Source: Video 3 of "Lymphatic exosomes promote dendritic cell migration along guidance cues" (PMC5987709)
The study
The authors collect exosome-rich vesicle fractions from the basolateral medium of cultured human lymphatic endothelial cells (LECs), resting or treated with the inflammatory cytokine TNFα, analyse their proteins, and test whether they affect the behaviour of human dendritic cells.

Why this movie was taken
It is one of three conditions in an endothelial monolayer assay. Mature human monocyte-derived dendritic cells, labelled with 5-carboxytetramethylrhodamine (shown red; a whole-cell dye, not an activity reporter), were placed on a confluent monolayer of primary human dermal LECs (unlabelled, grey brightfield) transduced to express mouse CCL21, a chemokine. Here vesicle fractions from TNFα-treated LECs were added; Videos 1 and 2 are the vesicle-free supernatant and resting-LEC vesicle conditions. Single panel, brightfield plus red overlay, widefield, 37°C. The methods give one image every 2.2 s for 40 min; the interval in this file is not confirmed and no clock is printed. The scale bar is unlabelled and its length is uncertain.

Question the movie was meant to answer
Do the dendritic cells cross the endothelial monolayer in this condition, and how many do so during the recording?

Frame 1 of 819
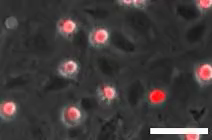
Mature dendritic cells are resting on a lymphatic endothelial monolayer, and none is visibly crossing it yet. In skin, such cells carry antigen into lymphatic vessels: their receptor CCR7 senses CCL21 made by the endothelium, actin-driven protrusions probe for gaps, and the cell squeezes through between endothelial cells. Here the endothelium supplies mouse CCL21, but the dendritic cells start on the exposed apical face, so crossing runs opposite to the normal tissue-to-lumen route. The added variable is vesicles from TNFα-treated endothelium, which might alter how dendritic cells protrude, move or cross.

About ten labelled dendritic cells are in view, some cut off by the field edge. Most are round with bright refractile rims, as expected of thick cells sitting above the monolayer; a cell that spreads beneath it should flatten and lose that rim. A few have ragged margins, probably early ruffles or short protrusions, but none is clearly elongated. One compact, strongly labelled cell lacks the rim; it could already lie lower or be a damaged cell, and one frame cannot decide. The endothelium appears as faint, flat cells with darker oval or spindle-shaped areas, possibly nuclear regions; their junctions are not resolved.

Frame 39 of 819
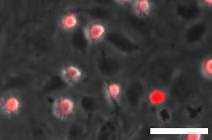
The dendritic cells are moving slowly and reshaping on top of the endothelium, with no completed crossing. Rim-bearing cells shift by about one diameter or less in different directions, so they are not following a shared CCL21 gradient or flow. The cell near the centre moves one way and then partly back, while its upper neighbour changes from round to angular and the one on its left becomes pointed. This fits actin-driven probing before a direction is fixed; chemokine presented all over the monolayer would probably give such undirected movement.

Small dark patches come and go at some margins, and a dark streak now trails from the central cell. They could be thin protrusions, perhaps reaching beneath the endothelium, but these views cannot place them above or below it.

The compact, rimless cell has neither moved nor spread, making a damaged or inactive cell likelier than one crawling underneath. A vesicle effect cannot be judged without the other conditions.

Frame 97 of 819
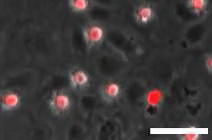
The dendritic cells are still searching the apical face, and none has lost its bright rim as expected for a cell slipping beneath the endothelium. One upper cell now migrates persistently, covering more than one diameter toward and partly past the field edge. The cell left of centre stretches sideways, then rounds up slightly farther along, as if its front extends and actomyosin contraction probably pulls in its rear. Its neighbours mostly stay local, so migration remains individual rather than shared drift. The central cell has lost its trailing streak without sinking or flattening, which suits a retracted protrusion, though not proven to be one.

The compact, rimless cell has changed outline and shifted slightly, and the dark patch beside it has moved to lie against it. This weakens my earlier reading of an inactive or damaged cell: it could be alive under the monolayer, with the patch as a thin, unlabelled-looking protrusion, or the patch could be debris. Because it began rimless, it is not a crossing seen here.

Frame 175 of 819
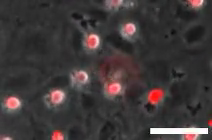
The dendritic cells are still crawling over the apical face, and no crossing is completed. The central cell comes closest: its rim fades over about a minute, stays weak around frames 139–157, then returns to its earlier brightness by about frame 173. It stays in place while it does so, as if it partly flattened or pushed into the monolayer and pulled back. In a comparable assay, dendritic cells arrested for minutes at the crossing site before transmigrating (PMC11294460), so this pause could be a first attempt. The diffuse label now beside it is probably an out-of-focus cell or debris drifting overhead, not dye spreading through endothelium; the rim begins to recover before it arrives, so the recovery belongs to the cell.

An upper cell turns inward and travels over one diameter while its neighbours mostly stay local, so direction remains individual.

Lobed dark patches have appeared above the left-hand upper cell, and another has shifted by about a diameter while the one below it barely moved. Such independent movement argues against bulk flow; they might be thin, unlabelled-looking protrusions or cells beneath the endothelium, but debris remains possible. The newcomer at the lower edge has little rim, but its entry from outside cannot count as a crossing.

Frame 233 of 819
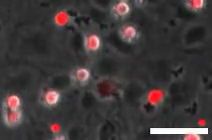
The central dendritic cell now appears to cross the endothelium, the first convincing transmigration here. Its rounded body shrinks in place while keeping its bright rim; then a dark, dimly labelled lobe spreads beside it until only a broad, flat, rimless cell remains. This is what would be seen if the cell poured its body through a narrow gap, probably by actin-driven extension ahead and actomyosin contraction behind. Most of the visible conversion occurs between about frames 204 and 223, after much longer probing. Flat spreading on the apical face is less likely, though no side view excludes it.

A strongly labelled cell drifts into focus and settles beside the dark lobed patches, round but rimless. This corrects my rim criterion: rim loss alone does not place a cell beneath, so the original compact cell may well be apical.

The other rimmed cells stay above; one crawls up to touch the leftmost cell. Crossing is therefore an individual event, with any vesicle contribution still unknown.

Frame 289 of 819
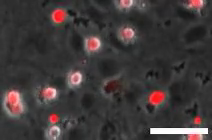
The central dendritic cell remains flat, dim and rimless throughout, which strengthens the case that it crossed, because its earlier dimming reversed. It draws in its broad outline, becomes angular and shifts by less than a diameter, so it is still reshaping, probably while crawling in the narrow space beneath the endothelium. Remaining flattened on the apical face is not excluded.

The neighbour farther left may be starting the same process. It first pulls in a small dark lobe and rounds up; then, from about frame 270, a dim, ragged lobe spreads from its left side while the bright, rimmed body narrows. That could be a leading protrusion entering a gap, but the earlier retraction shows that such probing is reversible, so this is not yet a second crossing.

The leftmost pair press together, while other rimmed cells crawl locally and one partly leaves the field. A weakly labelled, rimmed cell enters from the lower edge. New lobed patches appear near the compact cell; their identity remains unresolved.

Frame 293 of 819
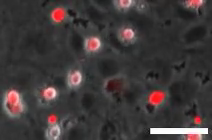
The dendritic cells make no new crossing in this very short interval, and the flattened central cell stays dim and rimless, as expected if it has remained under the endothelium. Its label now reaches slightly farther on the side away from its left-hand neighbours, with a soft edge. That may be a thin front extending as it crawls, but the shift is small.

The possible second crosser does not progress. Its rimmed body stays rounded, and the dim side lobe is no larger and perhaps slightly smaller, so the cell has not continued pouring into it. Probing, with a protrusion that can stall or withdraw, still fits at least as well as committed entry. The cell between it and the upper group lengthens slightly but keeps its full rim, consistent with small cortical shape changes on the apical face.

A brief brightening shared by all the labelled cells is an imaging effect, not a cellular response. The count remains one probable crossing.

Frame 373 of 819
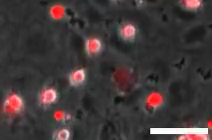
The central dendritic cell stays dim and rimless but is clearly active, which strengthens the reading that it has crossed and is alive beneath the endothelium. It first remains angular and notched while creeping away from its left-hand neighbours, then from about frame 360 re-spreads into a broad disc wider than any rimmed cell. Alternating retraction and spreading suggests actin-driven protrusion flattening the cell in the thin space under the monolayer, although flattening on the apical face is still possible.

The suspected second crosser withdraws its side lobe and shows only short-lived ragged margins around a full rim, so that attempt was reversible probing. The neighbour toward the centre lengthens, turns angular and shortens again, also without losing its rim.

In the leftmost pair, the dimmer partner becomes a new candidate. Its body darkens and dims between about frames 305 and 337, and the pale halo around it fades by about frame 353, while its companion keeps a full rim. This resembles the central cell's flattening but is slower, over about two minutes; the partners overlap, so it may instead be sliding under its companion. The count remains one probable crossing.

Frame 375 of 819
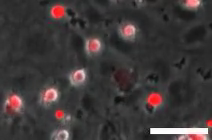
The dendritic cells make no new crossing in this two-frame step, and the central cell keeps its broad, flat, rimless shape, consistent with its remaining under the endothelium. Its label looks fainter only because all labelled cells return from a brief shared brightening, an imaging change rather than further thinning or loss of dye.

The suspected second crosser shifts a fraction of a diameter toward the centre, with its full rim intact and a slightly thinner ragged fringe on the opposite side. This fits a small crawl on the apical face with its rear margin drawn in, though so small a step could also be a wobble.

In the leftmost pair, the dimmer partner is still the dark, weakly labelled lobe it had become before the brightening, beside its rimmed companion. It resembles the flattened central cell and may be spreading thin, perhaps beneath the endothelium, but the overlap hides its outline. The count remains one probable crossing.

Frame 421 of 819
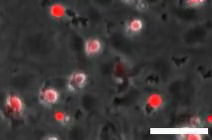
The central dendritic cell changes from a disc into a branched, migrating form, which further supports its being alive beneath the endothelium. From about frame 390 its labelled body narrows while dark arms lengthen toward the lower edge and the neighbouring compact cell. Contraction is probably gathering the thick, dye-rich body as actin extends thin arms through the confined space. The arms look almost unlabelled and resemble the lobed patches elsewhere, so some of those may be thin parts of dendritic cells rather than debris.

Near the scale bar, a dark, dimly labelled sheet appears beside a small rimmed body by about frame 406. This resembles the central cell midway through its crossing, but the cell's origin at the field edge is unclear, so it is only a candidate.

The upper of the two rimmed cells left of centre dims slightly, and its rim becomes uneven beside a small bright bulge: perhaps early entry, perhaps reversible probing. The leftmost pair's dark lobe spreads farther. The count remains one probable crossing, with several candidates.

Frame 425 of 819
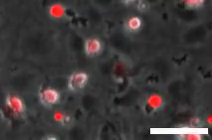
No dendritic cell completes a crossing in this short step, but one candidate may be progressing. Near the scale bar, the small rimmed body beside the dim sheet loses contrast while the other rimmed cells keep theirs. This would fit the last thick part of a cell passing through a gap, but the change is small and the cell's origin is still unclear.

The upper of the two rimmed cells left of centre draws its small bright bulge into a wider, oval outline without losing its rim, which favours a reversible bleb or ruffle over early entry. The rimmed cell farthest from it in the upper group crawls steadily a fraction of a diameter, staying round and apical.

The central cell keeps its dim body and curved arms, as expected if it is still beneath the endothelium; its momentary brightening is shared by other cells, so it is an imaging effect. The count remains one probable crossing.

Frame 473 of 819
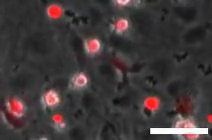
A second dendritic cell now probably finishes crossing. Near the scale bar, the small rimmed body beside the dim sheet fades by about frame 441, leaving only a flat, rimless, dimly labelled cell. This repeats the central cell's sequence, as if the last thick part drained through a gap. The cell then gathers into a compact disc, moves away from the scale bar and extends a dark arm toward the compact cell, so it is alive and migrating, probably beneath the endothelium. Its start at the field edge was unclear, so this count is less secure than the first.

The central cell pulls its body into a spindle between a blunt end and two dark arms, consistent with crawling in a confined space. The leftmost pair's dim partner forms a flat crescent beside its rimmed companion, a possible third crossing, though overlap hid its passage.

The upper of the two rimmed cells left of centre rounds up with a full rim, supporting reversible probing. The rimmed cell nearest the central one stays in one place with its rim intact. An upper cell crawls about one diameter with ragged margins, still apical. The count is two probable crossings.

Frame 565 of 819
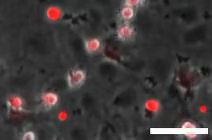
The cells judged to have crossed now migrate with changing polarity, which supports their being alive beneath the endothelium. The central cell moves toward its upper rimmed neighbour: its body advances while one dark arm disappears by about frame 519 and the other thins into a trailing tail. Those arms, which I treated as extending protrusions, have therefore ended up at the rear. The second crosser travels over one diameter from the scale bar, elongating and then spreading several dark arms, probably alternating actin-driven protrusion with contraction.

The leftmost pair separates enough to show the dim partner as its own flat, rimless cell beside a still-rimmed companion. This strengthens a third crossing, though its passage was overlapped.

The two rimmed cells left of centre become ragged, and the lower one spreads a faint lobe after about frame 534, but both keep thick bodies, so this could again be reversible probing. Upper cells enter in a loose file while remaining apical. The count is two probable crossings plus this likely third.

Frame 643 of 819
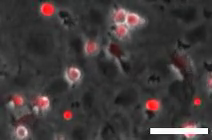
The dendritic cells that appear to have crossed keep migrating, but no further crossing is completed. The second crosser advances away from the scale bar and becomes elongated, trailing dark arms. The central cell reaches toward the upper rimmed cells until about frame 630, then shortens its front while keeping its tail. Protrusion therefore remains reversible after crossing, probably as actin extension alternates with contraction.

The rimmed cell nearest the central one, stationary and fully rimmed until now, loses much of its rim contrast from about frame 570. It stays in place and does not recover by the end of this interval, which would fit early entry after a long arrest, though no flat lobe shows yet.

The third flat cell separates from its companion and reaches the rimmed cell at the lower edge, partly overlapping it around frames 617–630. This fits movement in different layers and supports the third crossing, without proving it. Its former companion is also losing its rim, which now survives mainly on one side beside a widening pale patch; that patch could be a displaced endothelial edge or a thin cell margin.

The two rimmed cells left of centre round up again, favouring reversible probing, although the lower one is ragged by the end. Three upper cells gather into a touching, still-apical cluster. The count remains two probable crossings plus one likely.

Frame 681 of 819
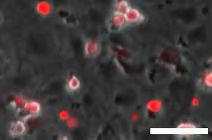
A fourth dendritic cell may now be entering the endothelium. At the far left, the third flat cell's former companion has little bright rim left, and from about frame 660 a dark, dimly labelled lobe grows from its outer side while the labelled body shrinks. This resembles the middle of the central cell's crossing, but a thick body remains and earlier lobes were withdrawn. The lower left-of-centre cell crawls into contact with it, keeping its rim.

The rimmed cell nearest the central one does not recover: it stays in place with a weak, one-sided rim while its body remains well labelled. It is a second candidate for early entry.

The upper left-of-centre cell first has a ragged lower margin, then draws it in and becomes a small, pointed teardrop. Its body shrinks as the central cell's did before crossing, but no flat lobe appears, so contraction or reversible probing fits equally well.

The second crosser advances toward the central cell and pulls in its long trailing arms. The central cell lengthens the arm I called a trailing tail, curving it toward the second crosser, so it may be repolarizing. Small, round labelled bodies that drift in from outside are not crawling and cannot count. The count remains two probable crossings plus one likely, with one strong candidate.

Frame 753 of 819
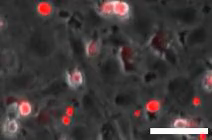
A fourth dendritic cell has probably moved further into the endothelium at the far left. Its thick labelled body keeps shrinking toward the rimmed neighbour, and by now little can be seen except the dark, flat, dimly labelled lobe that first spread from its outer side. This repeats the earlier sequence of a body draining through a gap, but the neighbour overlaps the last part and the lobe has not moved off as its own cell, so completion cannot be claimed.

The rimmed cell nearest the central one also keeps shrinking where it stands, with only a thin pale crescent on one side, and a short dark projection has appeared above it. This fits slow entry, or a cell thinning and flattening in place.

The central cell has repolarized, as I suspected. Its dye-rich body shifts into the curved arm and the old pointed front is drawn in, leaving a short, bent cell. The second crosser turns away from it toward the upper edge, trailing dark arms, while the third flat cell creeps inward by nearly a diameter.

The teardrop cell re-expands into a ragged, rimmed form, favouring reversible probing. The upper cluster crawls partly across the field edge, still apical. Near the scale bar, a rimmed cell now has a dim lobe beside it, a new but partly hidden candidate. The count is two probable crossings plus two likely.

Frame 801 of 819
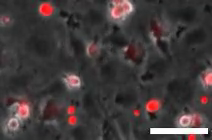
The dendritic cells that have probably crossed keep remodelling, and no new crossing is completed. The central cell gathers its body until about frame 769, then pushes out dark lobes that merge by frame 801 into a broad, flat shield nearer the second crosser, probably actin-driven spreading in a confined layer. The second crosser lengthens toward the upper edge with a dark tail behind, and the third flat cell widens.

At the far left, the fourth cell's dark lobe stays put, while dim label joins it to a neighbour whose rim is becoming uneven, so its entry has not visibly advanced. The rimmed cell nearest the central one continues to shrink and dim without moving.

Near the scale bar, the dim lobe enlarges into a rounded, well-labelled body with a faint halo. It could be a separate cell or one body passing through a gap.

The teardrop cell rounds up, then becomes ragged again, so its probing remains reversible. The upper cluster crawls back into the field, its cells still rimmed and apical. The count remains two probable crossings plus two likely, the fourth less secure.

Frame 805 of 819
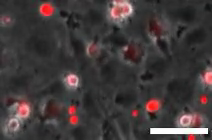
The dendritic cells complete no new crossing in this four-frame step, but those still on the apical face keep probing. The teardrop cell pulls in its ragged, pointed side and becomes round within about two frames, keeping a full rim, so its protrusions again prove short-lived. The second crosser's body edges toward the upper edge while its dark tail stays put, and the central cell draws in a small lower lobe, as expected of cells still crawling in a thin layer.

A brief shared brightening, an imaging effect, exposes dye in broad, dim areas on both sides of the weakly rimmed cell nearest the central one. In earlier brightenings, when it was fully rimmed, its surroundings showed only a weaker, more even glow. Together with its shrinking, stationary body, this suggests that much of the cell has already spread thin, probably under the endothelium, although out-of-focus label is possible and a thick part remains; I treat it as a fifth, unfinished candidate. The far-left lobe and the pair near the scale bar do not advance. The count remains two probable crossings plus two likely.

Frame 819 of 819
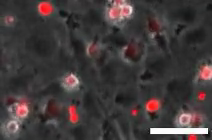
The dendritic cells make no new crossing before the recording ends, and apical cells are still probing. The teardrop cell, round at the last note, becomes angular and ragged again while keeping its rim, another turn of its reversible protrusion cycle. A rimmed cell at the edge beyond the compact cell crawls inward with a ragged margin and a thin pale fringe, still apical. The second crosser's body edges toward the upper edge ahead of its dark tail, and the central cell draws in some of its ragged margin, probably by contraction in the thin layer.

The weakly rimmed cell nearest the central one remains a small body with a pale crescent on one side and a faint dark lobe beside it, so its apparent entry is unfinished. The far-left lobe and the pair near the scale bar also remain unresolved. The final count is two probable crossings plus two likely, the fourth unfinished, with the weakly rimmed cell a fifth candidate. The central cell entered rapidly after long probing, but the later candidates are slower, and crossed cells stayed motile. Whether the vesicles promoted this requires the other two conditions.

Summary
Mature dendritic cells search the apical face of a CCL21-expressing lymphatic endothelium, probing with reversible protrusions until some probably squeeze through and flatten beneath it. Known biology attributes this to CCR7 sensing and actomyosin; neither is imaged here. In a similar assay, dendritic cells arrested for 3–15 min before crossing, mostly where three or more endothelial cells meet (PMC11294460). At 2.2 s per frame the file lasts about 30 min, not 40, so times are approximate.

Until about frame 200 (7 min), rounded, rimmed cells crawled in individual directions without crossing. The central cell lost and regained its rim once (frames 121–173), then converted into a flat, dim, rimless cell over frames 204–223 (about 40 s) and never regained a full rim. A second cell near the scale bar finished by about frame 441 (16 min). A third, in the leftmost pair, darkened and flattened over about frames 305–353 (11–13 min) and stood alone by frame 565. Its companion spread a similar lobe from about frame 660 (24 min) but had not moved off by the end. The stationary cell nearest the central one lost most of its rim from about frame 570 (21 min) and shrank without recovering. The flat cells kept migrating and repolarizing, as T cells do when they crawl flattened beneath endothelium (PMC5810271), while other apical cells, including the teardrop cell, repeatedly probed and withdrew.

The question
Yes, dendritic cells probably cross in this condition: I count two probable crossings plus two likely ones, the fourth incomplete. A fifth candidate, the weakly rimmed cell nearest the central one, was unfinished: its labelled area roughly halved, and a momentary brightening at frame 803 showed dye spread on both sides of it. The movie answers partly. The central cell is the clearest, seen apical at frame 1, converting at 204–223 and flat afterwards. The second (frames 406–441) began unclearly at the field edge, the third (305–565) was overlapped, and the fourth (660–819) never separated. The pair near the scale bar remains uncounted. Top view cannot exclude apical flattening, and cells entering or leaving make a percentage unreliable. In the single fields of the other conditions, I saw no lasting flattening with vesicle-free supernatant (Video 1) and one clear flattening cell with resting-cell vesicles (Video 2, about frames 560–770). That order fits a vesicle effect, but one field each, with different cell numbers, contrast and length, cannot establish it.

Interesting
1. The central cell probed for minutes, then converted in under a minute, whereas the third cell took about two minutes and the fourth and fifth candidates were unfinished after several. Finding or opening a gap may limit the rate for some cells, and squeezing the thick body through for others. Confidence is moderate for the different speeds, low for the cause. Confocal z-stacks with labelled VE-cadherin and LifeAct, comparing probing and transit times across vesicle conditions, would test it.

2. The third cell and its companion apparently entered at nearby places after long contact, but began about 13 min apart. One gap, or a locally weakened junction, may serve successive cells. Confidence is low, since overlap hid both passages and chance is possible. Junction imaging and comparing entry-site clustering with random placement would test it.

3. Flat cells kept reversing polarity: the central cell's arms became its rear, then its tail received the body. This suggests confined searching without a stable directional cue. Confidence is good for the repolarization, moderate for its location under the endothelium, low for the cause. Tracking flat cells with a basolateral CCL21 gradient, CCR7 blockade or ROCK inhibition after crossing would test it.

